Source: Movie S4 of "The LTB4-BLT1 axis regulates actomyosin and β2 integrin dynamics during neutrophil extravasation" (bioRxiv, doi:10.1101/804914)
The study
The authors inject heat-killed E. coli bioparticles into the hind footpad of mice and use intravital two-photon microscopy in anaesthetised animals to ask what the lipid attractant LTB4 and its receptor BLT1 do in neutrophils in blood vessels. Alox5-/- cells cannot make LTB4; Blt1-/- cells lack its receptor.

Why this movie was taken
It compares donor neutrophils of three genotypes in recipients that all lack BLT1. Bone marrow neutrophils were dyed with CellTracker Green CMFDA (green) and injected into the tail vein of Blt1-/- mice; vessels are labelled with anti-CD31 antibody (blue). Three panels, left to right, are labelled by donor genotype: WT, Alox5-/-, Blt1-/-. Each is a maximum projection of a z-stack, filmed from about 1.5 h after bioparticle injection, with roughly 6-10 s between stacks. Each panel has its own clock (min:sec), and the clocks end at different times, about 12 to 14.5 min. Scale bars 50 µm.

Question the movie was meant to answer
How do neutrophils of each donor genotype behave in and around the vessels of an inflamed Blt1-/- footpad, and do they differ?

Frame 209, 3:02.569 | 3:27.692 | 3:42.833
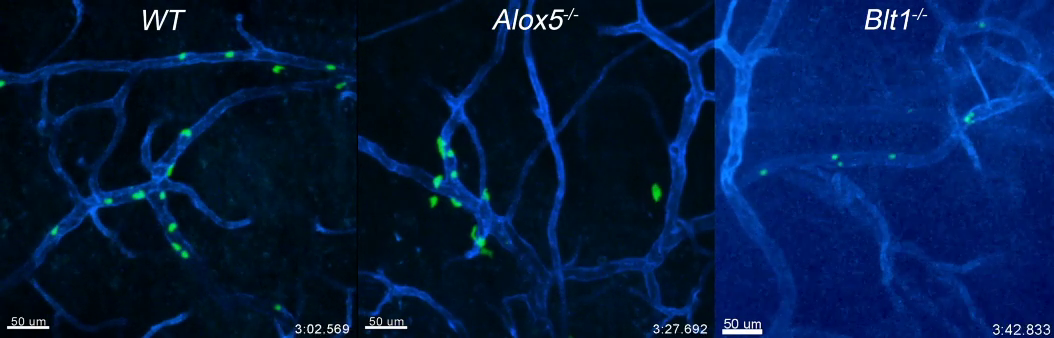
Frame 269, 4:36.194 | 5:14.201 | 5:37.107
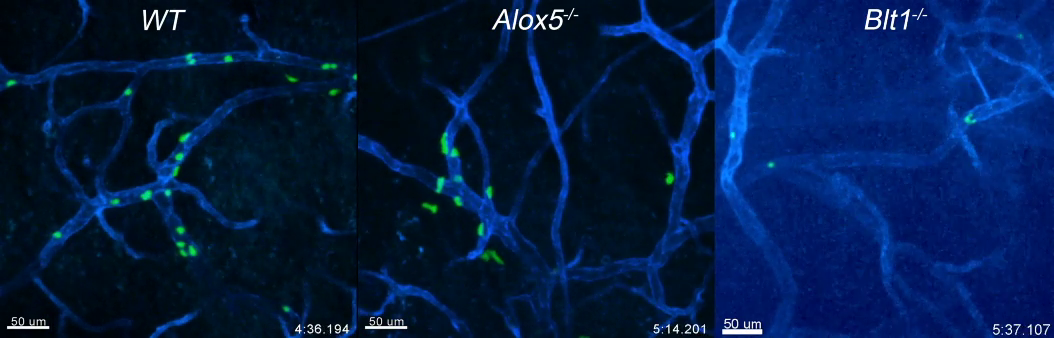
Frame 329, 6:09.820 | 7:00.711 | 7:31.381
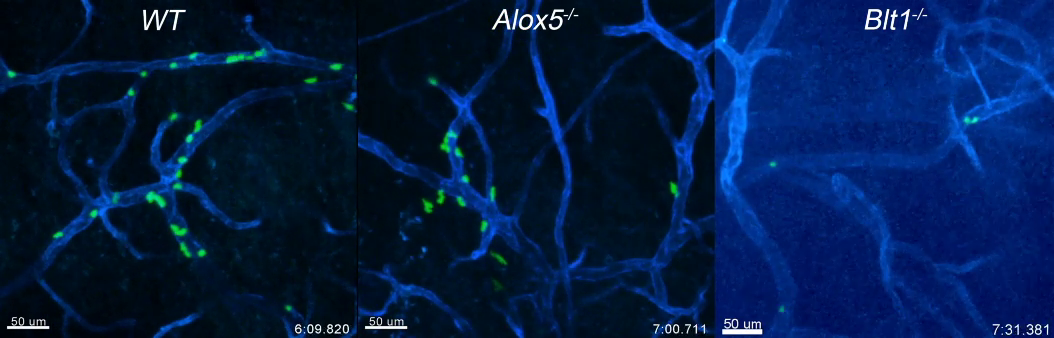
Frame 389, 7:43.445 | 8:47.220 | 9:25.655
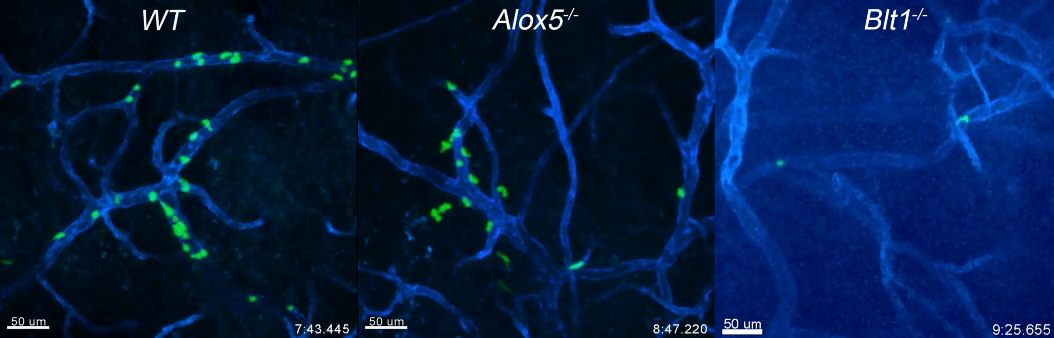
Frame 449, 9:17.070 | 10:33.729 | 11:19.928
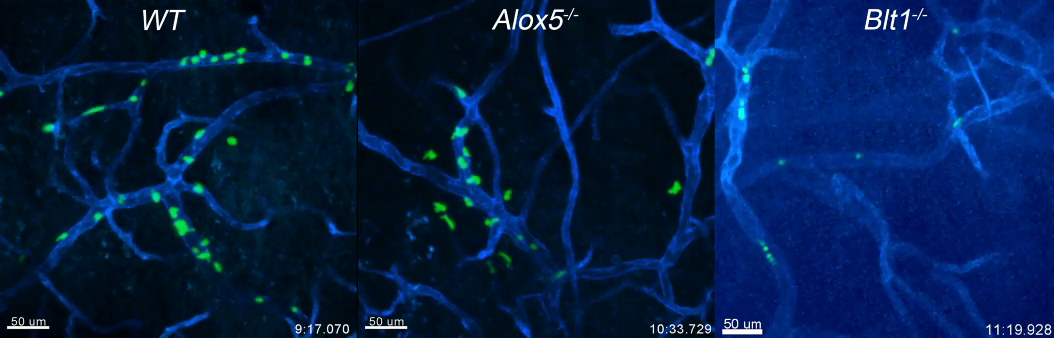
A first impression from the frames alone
An extravasated Alox5-/- neutrophil shuttles back and forth along one vessel instead of leaving it. Seen: the cell comes off the wall near the lower junction and crawls up beside the vessel. It turns back at about 3:50-4:36 and touches the outer wall. It then slides back down the same lane, roughly 20-25 µm over about 4 min, before detaching at about 9:19 and moving up and outward again. While in contact it rounds up, and from about 6:55 its lower edge overlaps the CD31 signal. Known: neutrophils can crawl along pericytes, and reverse transendothelial migration has been described elsewhere. Inference: the cell may be held in a perivascular lane, pulled back by a wall-associated cue such as host LTB4, or probing for re-entry. The notes record the turn and the release, but not that the path runs up, down and up in one lane. It is a single cell in a projection, so passing over or under the wall is possible.

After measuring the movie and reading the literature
Escaped white blood cell briefly revisits its vessel
One neutrophil that had left a blood vessel in an inflamed mouse foot crawled up beside it, looped back to lie against, over or under its wall for about three minutes, and then moved off again, a single event of a to-and-fro kind already described around vessels and not beyond what an undirected walk can give.

What cannot be tested comes first. Whether the cell truly touched the wall, and whether anything drew it there, needs 3D stacks, a labelled cue and many cells of each genotype. The movie offers a maximum projection of 3-um slices and one cell.

That one cell's loop is real. In the Alox5-/- panel a neutrophil lies over the lower junction of the right-hand vessel, clears the CD31 signal by about 2:00 and crawls upward beside the vessel. The tissue slides about 29 um to the right, so I measured the cell in vessel coordinates after checking the drift in five windows. It climbs 65 um, turns towards the vessel, goes back 23 um over three and a half minutes, overlaps the CD31 edge from about 6:47, rounds up, and lets go at 10:02-10:20. It then climbs about 20 um and moves outward.

Three details of the first reading change. The two legs are 12-16 um apart, a hairpin and not one lane. Release comes later than 9:19. And the cell does leave: in the last frame it is 14 um clear of the wall.

The overlap is ambiguous. Blue signal there is no higher than the bare vessel at the same place, so no endothelial cup is visible. Projected area nearly halves, which fits rounding or turning end-on above or below the vessel. Overlap peaks at 0.55, just above the 0.5 which the paper counts as inside; that is a caution for the rule, not evidence of re-entry.

Is a cue needed? A walk built from the cell's own steps beside a wall gave return in 43% of runs, a 20-um retrace in 40%, and both in 17%. Against my reading, steps from the other S4 cells gave both in only 5%, rising to 18% when scaled to this cell's speed. Over ten tracked cells, 5% each still leaves about a 40% chance of one such loop. It was seen in 1 of 6 Alox5-/- and 0 of 4 WT tracks here, and in 0 of 22 WT tracks in S3 and S2, many of them nearly still. This cannot separate genotypes.

The source paper does not describe or plot it; Fig. 1H shows the cell unmarked, and Fig. S1 and the supplementary legends do not cover it. Back-and-forth perivascular crawling is published (PMC6456621), as is return from tissue to a vessel (PMC7753044). What is left is a single-cell anecdote; host LTB4, a lane and re-entry remain guesses.

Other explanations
1. Passing over or under the vessel, or turned end-on in z, without real contact: about 35% (overlaps with the best explanation). For: blue in the overlap is no more than the vessel's own blue (frame 343: 103, against 107 before and 89 after; frame 379: 101, against 108 and 95), so no cup is visible; area shrinks. Against: the slide stops and the cell rounds up at the wall. Undecidable in a maximum projection.
2. Held or pulled back by a wall cue such as host LTB4, or by a perivascular lane: about 15%. For: Blt1-/- hosts can make LTB4 and the donor carries BLT1; the low joint chance (5%) with other cells' steps. Against: no cue measured, up- and down-legs are in different lanes, 1 of 6 against 0 of 4 is no genotype contrast, n = 1.
3. Attempted re-entry: about 7%. For: OF briefly exceeds the paper's 0.5 limit for 'inside'. Against: no CD31 change, never carried by flow, leaves on the same side.
4. Drift or tracking artefact: under 3%; survives registration and is seen by eye.

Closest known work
Nearest: PMC6456621 (opened, passages): two-photon imaging of mouse cremaster; neutrophils crawl perivascularly for over 20 min and 'migrated back and forth along the endothelial basement membrane within the pericyte sheath' before leaving. Same: to-and-fro beside the wall, then exit. Left as new: one cell that had a projected gap of about 10-13 um before returning, in an Alox5-/- donor cell in a Blt1-/- footpad.
PMC7753044 (opened, passages): neutrophils in inflamed brain tissue approach a vessel, move along it and re-enter the blood. Same: return from tissue to a wall. Differs: ours is not seen to enter.
PMC9672103 (opened, passages): abluminal crawling along pericytes, longer and less straight away from mast cells. Differs: pericytes labelled, no return from outside.
PMC4504024 (opened, passages): LTB4 drives reverse transendothelial migration in cremaster. Differs: no re-entry and no LTB4 measured here.
PMC10431918 (opened, passages): CD31 and detachment from the outer wall.
PMC11810868 (opened, passages): altered wall interaction in SLPI-deficient skin; no clear match.
PMC13694715 (abstract only): GPR84 and detachment from vessel walls.

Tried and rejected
Drift as the cause: rejected. CD31 enrichment or cup: not seen. First overlap estimate used a mask that excluded the cell's surroundings and understates overlap; replaced in a check. Green intensity as depth cue: not used, cell mean stays about 156-172 and looks display-limited. Genotype comparison: too few isolated cells (6 against 4); the tracker loses cells in clusters. S2 drifts 125 px, so its overlaps are weak. My first null used only the cell's own steps; the independent one made the joint event rarer (5%), and I lowered my confidence from 70% to 60%. Checks failed; printed output of 6 and 15 was lost to warnings, data re-read in checks.

